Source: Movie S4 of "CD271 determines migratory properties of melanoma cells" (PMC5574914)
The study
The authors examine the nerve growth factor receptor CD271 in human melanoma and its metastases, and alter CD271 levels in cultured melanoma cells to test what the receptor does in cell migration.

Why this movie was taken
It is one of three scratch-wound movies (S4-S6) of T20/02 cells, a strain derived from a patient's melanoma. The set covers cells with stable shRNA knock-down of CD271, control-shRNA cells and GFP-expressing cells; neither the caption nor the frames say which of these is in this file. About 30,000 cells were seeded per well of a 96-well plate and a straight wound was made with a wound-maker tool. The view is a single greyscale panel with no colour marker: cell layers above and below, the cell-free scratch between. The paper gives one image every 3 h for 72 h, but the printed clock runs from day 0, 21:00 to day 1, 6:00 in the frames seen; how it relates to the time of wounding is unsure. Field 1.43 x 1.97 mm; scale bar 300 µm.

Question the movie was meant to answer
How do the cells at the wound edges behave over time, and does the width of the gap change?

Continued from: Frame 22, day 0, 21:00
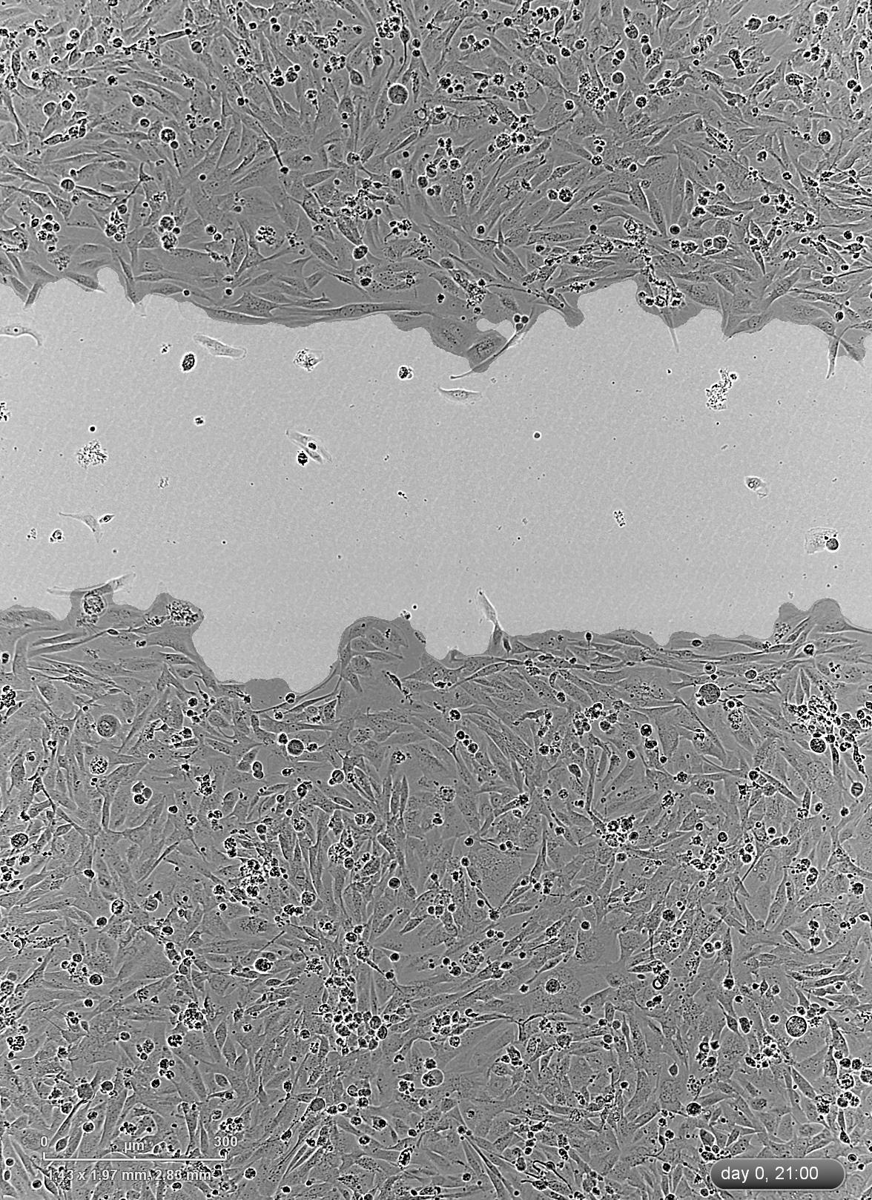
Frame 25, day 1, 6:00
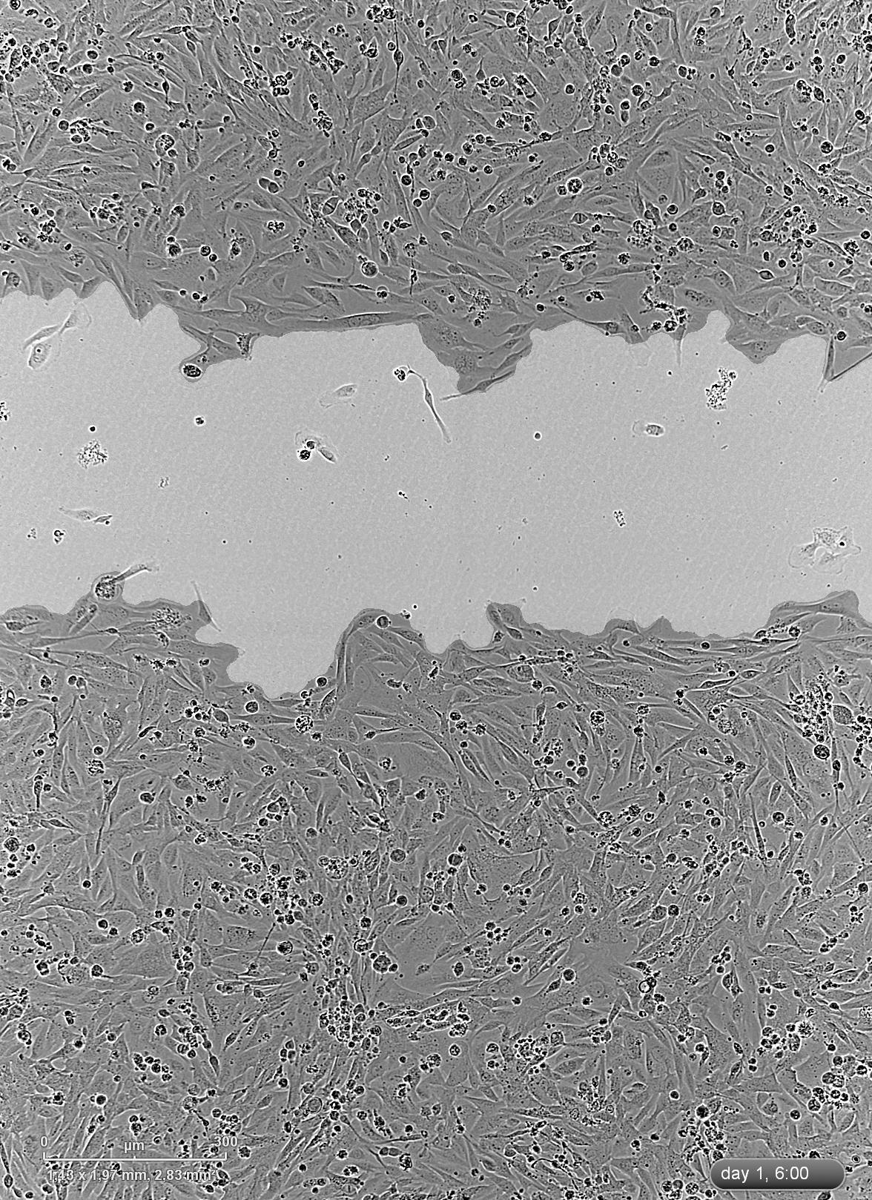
The upper sheet now makes most of the advance, about 30 of roughly 40 µm, while the lower sheet mainly rearranges. The central upper lobe closes its cleft and broadens within 3 h as the edge spindle cell rejoins it. On the lower side, a slender protruding cell spreads into a flat one, then a broader lobe stands there, probably as neighbours follow. The bay narrows from one flank, but its floor gains nothing.

Cells also multiply at and beyond the front. The rounded sister in the flat pair becomes two spread cells as the other sister rounds, and 3 h later four cells lie in contact, so both sisters most likely divided within a few hours of each other. At the upper margin, a doublet of rounded cells soon becomes two spreading ones, probably another division.

Exchange runs both ways. The upper sheet takes in a loose cell and the debris-laden one, so that cell was probably alive. A small lobe nearby disappears in the last 3 h and a free cell lies about 90 µm away, so a cell probably escaped; at one end, cells that had joined the sheet come loose again as a group of three. One loose cell crawls about 180 µm, mostly along the gap. Another rounds, then stretches to about 140 µm with one end at a stationary debris cluster, perhaps anchored there.

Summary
Two T20/02 melanoma sheets narrow the scratch slowly through local protrusion, partial withdrawal and filling of indentations. At clock day 0, 21:00 the gap averages about 800 µm; by day 1, 15:00 it is about 680 µm and by day 2, 9:00 about 620 µm. After the clock reset it is roughly 560 µm at day 0, 12:00 and 480 µm at day 1, 6:00. The cell layers change across the reset no more than over any other 3-h step, so imaging probably continued and the movie spans about 72 h, averaging a little over 2 µm/h per margin. Closure is fastest in the first 18 h (about 3 µm/h per margin), roughly halves in the middle, and picks up a little at the end.

Edge cells probably advance by actin-driven spreading and traction, while neighbours hold them in a loosely cohesive front. Upper cells build a multicellular lobe that persists and broadens, whereas smaller lobes come and go. Lower cells bulge and gradually fill their deep bay. Behind the fronts, many cells become more elongated. Loose cells leave, rejoin, crawl much faster than the sheets and divide in the gap. How much division inside the sheets aids closure cannot be measured here.

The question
The movie answers its descriptive question clearly: the gap narrows by about 40%, but stays open throughout. The first (day 0, 21:00) and last (day 1, 6:00 after the reset) frames show this best, and both margins contribute almost equally, about 160 µm each. The intermediate frames show that edge cells advance unevenly, forming lobes and bays, with temporary retreats, escapes and mergers. Local gains are less certain than the average, because the shaded border is an analysis mask that sometimes takes in cell-free space or debris. The movie cannot show whether CD271 changes migration, because the condition is unidentified. A companion movie (S5), which starts from sparser sheets, ends with only a narrow, broken strip left open, and another (S6) shows GFP fluorescence, so this file is probably one of the two shRNA strains. Knock-down of CD271 slowed wound migration in other melanoma work (PMC7564075), but slow closure alone cannot identify the strain here. The movie also cannot separate migration from proliferation.

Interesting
1. Single cells apparently crawl 120–200 µm within a few hours, while the fronts advance a few micrometres per hour. Cell–cell adhesion and uncoordinated headings may limit closure more than motility. Confidence in the speed difference is moderate to high, in the cause low. Nuclear tracking with cadherin perturbation would test it.

2. Long cells lie parallel to parts of the margin, notably the lower edge from day 1, 15:00 and beside the upper lobe late on. They may form a border under tension, yet the lower stretch advances about as fast as its neighbours, so it does not visibly restrain the front. The alignment is clear; tension is speculative. Myosin imaging and laser cutting of the edge would test it.

3. One isolated cell in the gap probably founds a family of four. It rounds at day 1, 15:00 and is two flat cells by 18:00; after the reset, its daughters round about 3 h apart (day 0, 21:00 and day 1, 0:00), and four touching cells are present by day 1, 3:00. If filming continued through the reset, the cycle is about 45–48 h, and cells can proliferate on the open substrate without the sheet. Confidence is moderate to high for the divisions, moderate for the timing. Nuclear labelling with a cell-cycle reporter would test it, and would show how much division adds to closure.

